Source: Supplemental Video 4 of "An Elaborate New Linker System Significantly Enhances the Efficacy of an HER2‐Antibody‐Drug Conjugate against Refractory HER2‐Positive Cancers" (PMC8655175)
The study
The authors build antibody-drug conjugates (LCB-ADCs) that join the HER2 antibody trastuzumab to the tubulin inhibitor MMAF through a new cleavable linker. They compare them with the approved conjugate T-DM1 (trastuzumab plus the microtubule inhibitor DM1) in cultured cancer cells and mouse tumours.

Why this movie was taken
It belongs to live imaging of JIMT-1, a human breast carcinoma line with low HER2 expression. The shared legend lists T-DM1, LCB-ADC2 or LCB-ADC3 at 0.25 µg/ml for 72 h; with four files, one may be an untreated control. Which condition this file shows is not stated and is unsure. Single panel, greyscale transmitted light (it looks like phase contrast), with no fluorescent marker described. Small text overlaid at the corners is not legible enough to give a clock or scale. The frame interval is not stated; the legend's 72 h may or may not be the recorded span. Many frames are repeats (about 415 distinct of 2073).

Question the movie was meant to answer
How do the shape, division, survival and number of JIMT-1 cells change over time under this condition?

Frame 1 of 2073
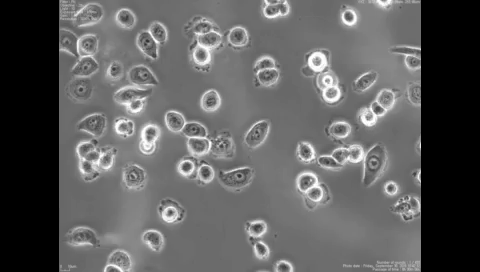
JIMT-1 cells are adherent human breast carcinoma cells that crawl on the dish, then round up to divide as microtubules build a spindle, and flatten again as two daughters. The conjugates are designed to disrupt that cycle: trastuzumab binds HER2 at the surface, the cell takes the complex in, and the released payload (MMAF or DM1) disturbs microtubules. In other cells such poisons hold mitosis at the spindle checkpoint, after which the cell dies or slips out undivided, often with abnormal nuclei. JIMT-1 carries only modest HER2 and resists trastuzumab itself, which should limit how much payload enters, so the linker's efficiency matters. In other work, 72 h of T-DM1 still left about three quarters of these cells viable (PMC3219209).

At the start the population is sparse and mostly intact, as single cells and small clusters with plenty of free substrate. Some cells are spread or spindle-shaped, with a clear nucleus and dark nucleoli, so they are in interphase. Many others are compact and phase-bright, some ringed by a thin, ruffled skirt of lamella, which suggests they are still spreading after plating. A few of the brightest spheres could be mitotic, but one frame cannot separate mitosis from weak attachment or early death. A few lumpy, granular cells may already be stressed. Nothing here reveals the treatment; this is the baseline for later division and survival.

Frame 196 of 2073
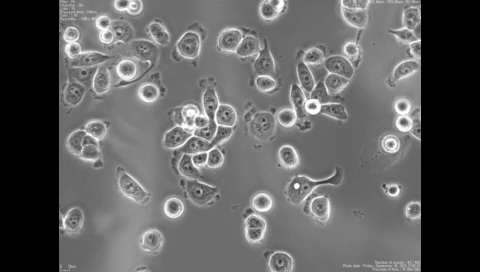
The JIMT-1 cells are mostly attached, motile and still able to divide. Many compact cells have spread and crawled into clusters, which supports the earlier idea that they were settling after plating. Ruffled lamellae at free edges suggest actin-driven protrusion, and one cell has drawn out a long, flared process.

On the right side, a large, smooth round cell is followed at nearly the same place by two smaller round cells, so it very probably completed mitosis. Paired bright spheres near the left and right edges now look like other recent divisions, although they were not all followed. At least these spindles probably worked, and there is no sign yet of widespread mitotic arrest.

Death is scattered. One bright cell near the right-hand cluster became blistered and broke into lobes, resembling apoptosis. Early divisions do not identify the condition: an untreated culture would divide, but so could treated cells before enough payload has been released.

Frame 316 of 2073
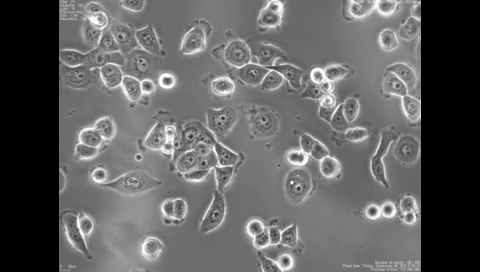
The JIMT-1 cells are still cycling, and mitosis looks brisk. At least five large round cells are each replaced by two smaller ones, including two neighbours right of the central cluster that divide in quick succession into a group of four. A later sphere near the lower right stays round for part of the interval, then gives two daughters. Splitting like this requires a working spindle and cytokinetic ring, so these cells are not held at the spindle checkpoint. The upper daughter pair has flattened and shows nuclei again, while the lower pair is still compact, so re-spreading varies.

Interphase cells keep remodelling. The flared cell pulls in its long process and becomes a broad disc, still carrying a bright vacuole-like inclusion, and clusters rearrange as cells crawl together. A few bright, lumpy cells in the clusters may be dying, but loss remains scattered and the population is becoming denser. This fits a control, or a treatment in which too little payload has yet acted.

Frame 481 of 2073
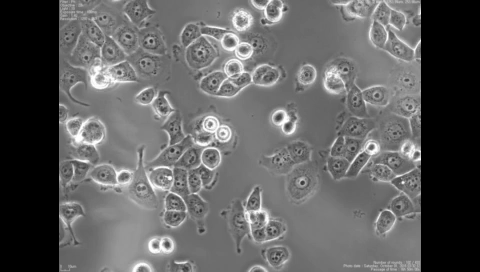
The JIMT-1 cells are still completing mitosis, and one can now be followed through the whole cycle of shape. The broad, flat cell near the centre keeps its nucleus and nucleoli for about four fifths of the interval while drawing in its margins, then becomes a smooth sphere and splits into two daughters. Its adhesions are probably released as the cortex stiffens. It spends only about 40 minutes round, which argues against prolonged spindle-checkpoint arrest.

At least two more cells below the central cluster round and split. An earlier dividing pair has re-spread as flat, nucleated daughters, so mitotic exit also looks normal. The resulting cells pack into larger, closely apposed sheets, and the population grows denser.

Death remains local: a cell in the right-hand cluster turns bright and lumpy, and a similar mass appears beside the upper-left sheet. A control, or a payload not yet effective, still fits equally well.

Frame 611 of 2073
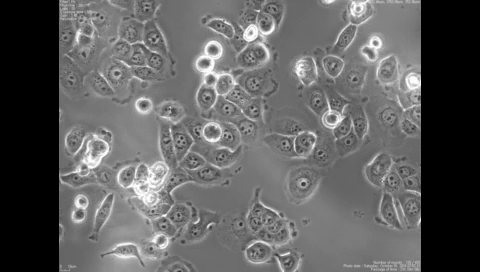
The JIMT-1 cells keep completing mitosis, and the population is still growing. Above the central cluster a large sphere stays round for about an hour, then splits into two. At the lower-left edge of the cluster two neighbouring spheres divide one after the other into four bright cells, some of which probably begin flattening by the end. The round pair in the open gap re-spreads and joins the right-hand sheet, so mitotic exit and re-adhesion also work. This still argues against broad checkpoint arrest.

A few cells behave differently. One small, smooth sphere left of the cluster emerges from a group of small bright cells and stays round and undivided through the second half; it is probably a daughter slow to re-spread, though a shrunken or poorly attached cell is possible. The cell at the top margin, smooth and round shortly before, bursts into blisters, stays granular and then condenses, as in apoptosis, perhaps from mitosis. A bright, dumbbell-shaped mass at the left edge turns lumpy, perhaps dying or failing to divide. The broad, flat cell right of centre stays in interphase throughout. Losses remain scattered, so the treatment is still undetermined.

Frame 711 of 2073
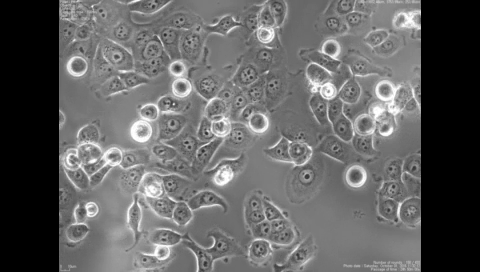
The balance is shifting: JIMT-1 cells still enter mitosis, but several now seem slow to leave it. The large sphere in the central cluster stays round and undivided almost throughout, over three hours, and a second sphere just left of it does the same. One at the left edge holds for roughly the second half. More smooth spheres have appeared by the end, including one right of the broad flat cell. Earlier cells split after roughly an hour round, so this may be spindle-checkpoint delay, as a tubulin poison would cause; weak attachment could also contribute.

The block is not complete, because other spheres still split and the small bright pair at upper right has spread into two flat, nucleated cells. The small sphere left of the cluster attaches to its vacuolated neighbour, so it was viable.

The blistered upper-right cell condenses beside small fragments, supporting apoptosis. A sphere below the central cluster becomes lobed, perhaps through death or faulty exit. An active payload is now more plausible, though unproven.

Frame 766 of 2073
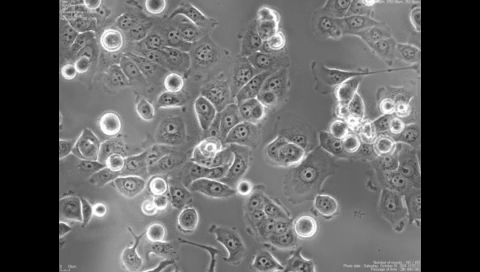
The JIMT-1 cells are still completing mitosis, which weakens the case for an active payload. The left-edge sphere splits into two smaller round cells midway through the interval, after about three hours round, so it was delayed rather than blocked. A sphere in the central cluster elongates, divides, and its daughters flatten again, so their spindles and cytokinetic rings evidently worked. In the upper-left sheet, a broad nucleated cell draws in and rounds near the end, while another sphere appears at the top margin; both probably are entering mitosis.

Prolonged rounding is real in a few cells. At least three large spheres, two left of or just above the central cluster and one near the broad flat cell, stay undivided throughout. They drift, so poor attachment could explain this as well as checkpoint delay.

The right-hand cluster contracts into a knot of round and irregular bright cells, probably mixing mitosis, detachment and death. Just above it, a spindle-shaped cell extends a long, thin process, which suggests that its interphase cytoskeleton can still support polarity. Treatment remains undetermined.

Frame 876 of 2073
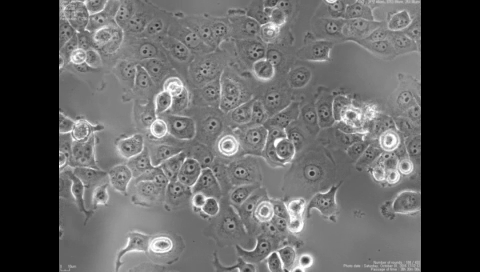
The JIMT-1 population is clearing much of its backlog of round cells by dividing and re-spreading, which argues further against a lasting mitotic block. The large sphere near the broad flat cell stays round almost throughout, then gives way to a bright two-lobed body, very probably a late division after about six hours round: delay, not permanent arrest. Two more spheres near the bottom also split, one after little more than an hour.

Exit may not always be clean. One lower-left sphere pinches into a dumbbell, then becomes a single oval body ringed by flat lamella, as if its cleavage furrow regressed, though overlapping daughters could look the same. At least three spheres, in the central cluster, the upper-left sheet and near the right edge, remain round.

The right-hand knot loosens, and many flat, nucleated cells now surround it, so much of it was alive, although a granular, probably dying mass remains. Cells have also bridged much of the gap to the central sheet. Beside the broad flat cell, a round, nucleated cell lies within a neighbour's outline, with the neighbour's own nucleus at the rim and a bright crescent opening beside the inner cell. This resembles a cell-in-cell structure, although an overlying cell is not excluded. Treatment remains undetermined.

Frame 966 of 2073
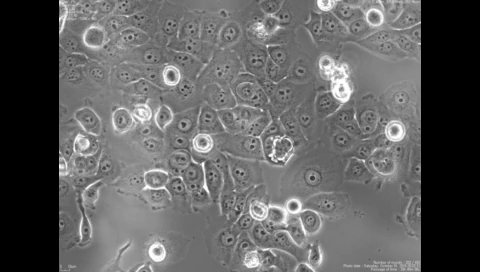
Mitotic exit and persistent rounding now sit side by side in the JIMT-1 sheet. The two-lobed body below the broad flat cell separates into two spheres, confirming the late division. One daughter very probably flattens and regains a visible nucleus while a small sphere stays beside it. Another cell in the central sheet rounds, appears to split and re-spreads within about two hours, so spindles are not generally blocked. The compact cells at lower right also flatten, helping the sheet expand.

Yet the central, upper-left and right-edge spheres stay round throughout. Mitotic delay is possible, but so are weak attachment or lying on top of neighbours.

The suspected engulfed cell becomes covered in bright blebs within its neighbour's outline, and these persist while a dark, nucleus-like centre stays visible. Active cortical blebbing of a live inner cell therefore fits as well as early apoptosis, and an overlying cell is not excluded. The granular knot contracts and moves off the flat cells, and a sphere that rounds beside it breaks into fragments, probably as dying cells lose adhesion. Loss remains local, and the treatment undetermined.

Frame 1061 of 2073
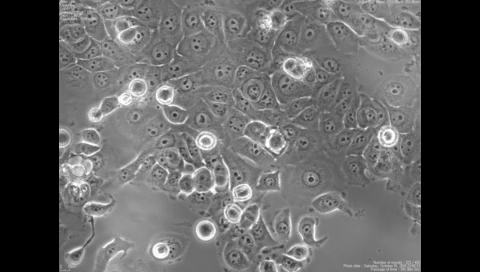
JIMT-1 cells are still passing through mitosis at different speeds. Below the granular knot, a flat nucleated cell rounds, elongates, splits and re-spreads within the interval, so its spindle and furrow work. Two rounded cells at the left margin also divide. A cell in the upper-left sheet that rounded as the interval opened splits near the end after about two and a half hours, showing that slow mitosis can still end in division. The small sphere near the broad flat cell moves, attaches and regains a visible nucleus. It is the second daughter of the late division, so both products of a roughly six-hour round phase return to interphase.

Several spheres, including the central and right-edge ones and an older one in the upper-left sheet, remain undivided; they may be delayed, weakly attached or overlying.

In the suspected cell-in-cell pair the blebs give way to smooth crescents, return, then partly subside around an enduring round body. That suggests active cortical contraction, known in entosis, though a dying or overlying cell is not excluded. Lumpy cells persist in the knot and at the left edge, but there is no general arrest. Treatment remains undetermined.

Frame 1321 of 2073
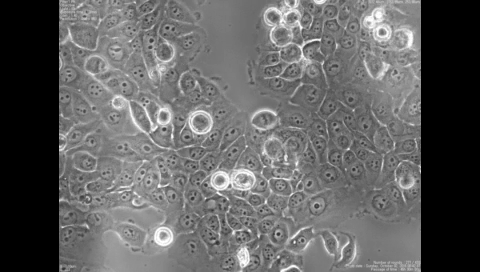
The JIMT-1 cells go through a burst of mitosis and then pack into a denser sheet. Early in the interval, several cells in and below the central cluster round up together. By the end, small, polygonal, nucleated cells fill much of that area, and several round cells elsewhere show a bar across the middle, probably chromosomes aligned at metaphase. That requires a working spindle, so a broad microtubule block is unlikely. The sheet also reorganises: the broad flat cell shifts toward the open lower substrate while a gap opens at the top, bordered by ruffled lamellae. Cells are probably pulling apart under tension as they migrate.

Persistent rounding now shows opposite outcomes. The upper-left sphere, round for at least 16 hours, abruptly breaks into a granular mass, as in apoptosis; death after a long mitotic arrest fits, but so does death after lost adhesion. The oval lower-left cell instead flattens completely for about an hour, then a sphere forms there beside a flat, nucleated partner, so its rounding was reversible.

Other death is local. The suspected cell-in-cell pair rounds up, becomes part of a granular mass and then largely clears, so at least one of its cells probably died. A second granular mass below condenses. A central pair stays round, perhaps delayed or overlying. Net growth favours a control or weak payload effect, without proving either.

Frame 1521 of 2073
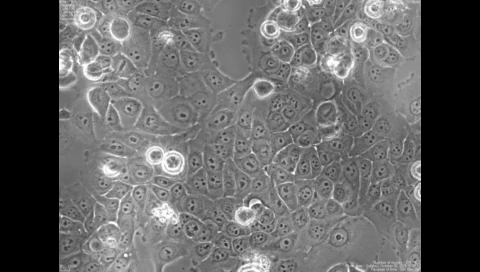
The JIMT-1 sheet still grows by division, but long rounding now leads to different fates. A cell in the upper central sheet rounds, splits cleanly and re-spreads within the interval, and another dividing pair near the granular central sphere does the same. That sphere, round for a long time, gives way to two bodies under a bright crescent, and a flat, nucleated cell lies there by the end. This is very probably late division.

A second cell-in-cell structure appears right of centre and gives clearer evidence. A round, nucleated cell sits within a flat host whose nuclear region carries many nucleolus-like dots. The inner cell shows a metaphase-like bar, pinches and becomes two ringed, nucleated daughters that remain within the host's outline. In other cultures a minority of entotic inner cells do divide this way (PMC10907354), so the inner cell is alive, not simply being digested.

The lower-left sphere, undivided for about 11 hours, abruptly breaks into blebs, resembling apoptosis; mitotic delay or poor attachment could precede this. Several other spheres also turn granular, so death is more frequent but still scattered. The large left-central sphere ends as two unequal spheres, through uneven division or a neighbour rounding beside it. Cells also join across the lower end of the top gap, so migration and adhesion still work. A weak payload effect is possible, but a crowded control is not excluded.

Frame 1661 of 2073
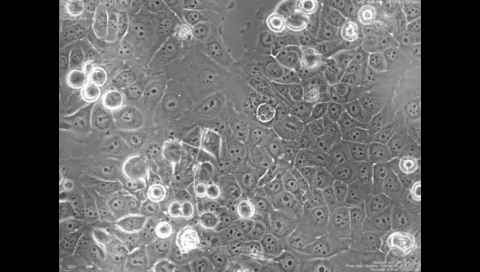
Division still dominates the JIMT-1 sheet, but its fidelity is now in question. Left of centre, a flat cell rounds, aligns a metaphase bar, splits and re-spreads. Later, several cells below it round up, one with a clear metaphase bar and two giving rise to pairs, so bipolar spindles and furrows still work.

At the tip of the top gap, one compact cell very probably divides into three small spheres, whose site soon looks flat again. A tripolar spindle would explain this. Carcinoma cells with extra centrosomes do this untreated, and low doses of microtubule drugs can promote it elsewhere, so it does not identify the condition.

The two inner daughters of the cell-in-cell structure now separate in fate. Both first regain bright, beaded rims; near the end one is no longer seen beside the host, through escape and re-spreading or loss, while the other stays enclosed.

A refractile, stringy mass, probably dead-cell or matrix material, also settles in the lower-left area. Nearby cells become angular and stalked, perhaps pulled by its strands, so their shapes need not reflect payload action. Persistent spheres cluster at the left edge, while granular bodies remain scattered; treatment stays undetermined.

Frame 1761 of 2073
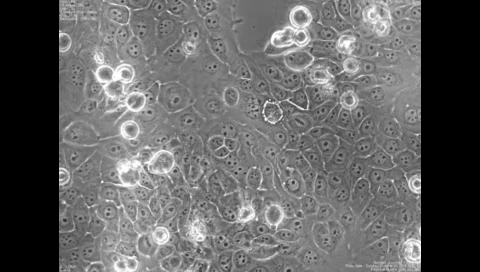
Multipolar division now has direct support. The angular cell beside the stringy material rounds, divides into three small spheres, and flattens into three cells meeting at Y-shaped borders, each with a visible nucleus. A tripolar spindle followed by furrows between all three poles would produce this. The daughters probably inherit unequal chromosome sets, so their survival is not assured. As before, extra centrosomes or mild microtubule disturbance could be responsible.

Mitotic timing also varies. Two adjacent pairs of spheres re-spread normally, and small nucleated polygonal cells fill the area. Yet a large, flat cell beside the remaining enclosed cell holds a clear metaphase bar for the whole interval, about three and a half hours, without separating it. A spindle has formed there, so some chromosome attachment may remain unsatisfied and keep the checkpoint on. The angular, stalked shapes disappear as the strands clear, which supports temporary pulling rather than lasting damage.

Not every round cell exits safely. The sphere right of these pairs abruptly turns granular and shrinks into a persistent bright mass, resembling apoptosis, possibly from mitosis. The left-hand spheres drift as a chain, suggesting weak attachment. Death remains scattered within a crowded, growing sheet, so the treatment is still undetermined.

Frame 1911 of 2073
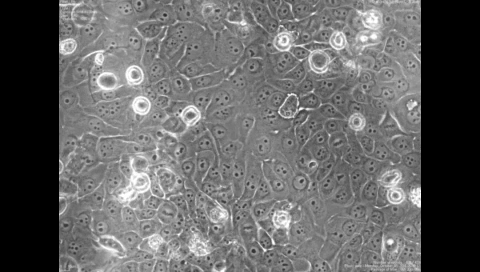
The JIMT-1 population closes its last large gap and becomes confluent while still dividing. About midway through the interval, flat, nucleated cells cover the top opening, probably through migration plus new daughters. On the left, one sphere splits early, and two flat neighbours, one at the margin and one nearer the centre, round, split and flatten again within half the interval. The oval cell at lower centre also gives two re-spreading daughters. Dark metaphase-like bars lie within several flatter cells in the sheet, so spindles evidently form even where crowding may limit rounding. The flat cell that already held such a bar keeps it until about a third of the way in, more than five hours in all, and then loses it without a division I can make out: a real metaphase delay, though in one cell.

The chain of left-hand spheres behaves differently: its members separate and drift, but most stay round while neighbours finish mitosis. Weak attachment on top of the sheet fits, although some could be arrested. Another cell, toward lower right, rounds and drifts without visibly dividing, then ends ringed by bright lumps, perhaps dying after delay.

Granular bodies persist or float through, so death continues but growth outpaces it. This favours a control or weak payload effect, without settling which.

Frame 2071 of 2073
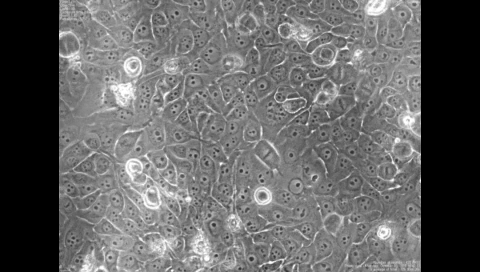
The JIMT-1 sheet ends the movie confluent and still dividing, while long-rounded cells meet divergent fates. Clear metaphase bars remain in several cells, including a large one near the centre and one at the left edge, so chromosomes still align on working spindles. Beside the left-hand chain, a round cell very probably divides, and small nucleated cells fill its place.

At least three other spheres, two from the left-hand chain and one at upper right, abruptly break into granular, blebbed masses, as in apoptosis. Death after prolonged mitosis fits, but so does death after lost adhesion, so weak attachment alone does not explain them. The large upper-right sphere instead flattens and shows a nucleus without visible division; this could be mitotic slippage or simple reattachment. Other spheres stay round. The enclosed cell keeps its bright rim beside the host's many nucleolus-like dots but turns granular inside, so it is probably being degraded slowly or has died in place.

Overall, proliferation outpaced scattered, late-increasing death. This rules out an effective population-wide mitotic block and favours a control or weak payload effect, but does not identify the condition.

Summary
JIMT-1 cells grow by cycling between two states. In interphase they adhere and crawl. In mitosis they release much of their adhesion, round up, build a microtubule spindle, split and re-spread.

The movie's own counter gives one image every 10 minutes, 433 rounds in 72 h, or about 29 frames per hour. At frame 1 the population was sparse and still settling. By frames 196–611 (7–21 h) cells had spread into clusters, and many rounded cells divided after roughly an hour round. From about frames 600–700 some cells stayed round for 3 h to more than 16 h, yet others divided normally and several of the slow ones later split. Division, spreading and migration built a broad sheet by frame 966 (34 h). A burst of mitoses around frames 1061–1321 (37–46 h) packed it with small cells. A gap opened at the top, then closed by frame 1911 (66 h), and the sheet was confluent at frame 2071 (72 h), with metaphase bars still present. Death was scattered throughout and rose late, partly among long-rounded cells.

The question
The movie answers partly. Under this condition cell number rose strongly, from scattered cells to a confluent sheet; the cell-covered area, estimated from image texture, rose from about 60% to 97%. Shape changed from compact or spindle-like to flat and polygonal, with transient mitotic rounding. Repeated divisions and late metaphase bars exclude an effective population-wide mitotic block. Survival was good overall, with abrupt breakdown of round cells more frequent after about frame 1150 (40 h).

The three companion movies give context. In Videos 2 and 3 round cells accumulate en masse (about 46 and 37 detected near 25 h, against 13 here), fail to fill the dish and leave much debris, as expected of an active tubulin payload. In Video 1 the cells reach confluence as here, with fewer round cells (about 7 near 25 h). This file therefore belongs with the two that escape the block. An untreated control or T-DM1 is more likely than either LCB conjugate; T-DM1 alone left about 76% of JIMT-1 cells viable at 72 h in other work (PMC3219209). That is inference: the movies are unlabelled, carry different dates and start at different densities. The prolonged rounding here could be a weak payload effect or weak attachment.

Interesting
1. Tripolar division. One cell gave three nucleated daughters (frames 1661–1761), and another very probably did so earlier. Extra centrosomes or mild microtubule disturbance could explain this. I am fairly sure of the event, not its cause. Imaging tagged centrosomes and chromosomes, with and without conjugate, would test it.

2. Divergent fates of slow cells. One round for about 6 h divided late and both daughters re-spread (frames 697–1061); one round for more than 16 h broke up (about frame 1153); one flattened without visible division (frame 2071). A flat cell held a metaphase bar for over 5 h (frames 1661–1809). Checkpoint delay fits the last well; floating cells can mimic it in the others. A histone marker with a cyclin B reporter would separate arrest, slippage and detachment.

3. Cell-in-cell structures. Right of centre an apparently enclosed cell aligned a metaphase bar and divided within its host (frames 1361–1421); one daughter left or was lost near frame 1650, and the other stayed enclosed to the end. An earlier pair (from about frame 817, perhaps sooner) blebbed for hours and then rounded into a dying mass. Entosis fits, and inner-cell division and escape are known in it (PMC10907354), but phase contrast cannot prove enclosure. The host's many nucleolus-like dots suggest a multilobed or multinucleate state. Membrane and nuclear labels imaged in depth would test both.

4. A giant, non-dividing cell. The vacuolated, flared cell of the early frames became the broad flat cell with one large nucleus and stayed in interphase from about frame 113 to 1521 (nearly 49 h) while neighbours divided. It may be polyploid or senescent; I am confident of its persistence but not its state. DNA-content imaging, a cell-cycle (FUCCI) reporter and senescence staining could test this.

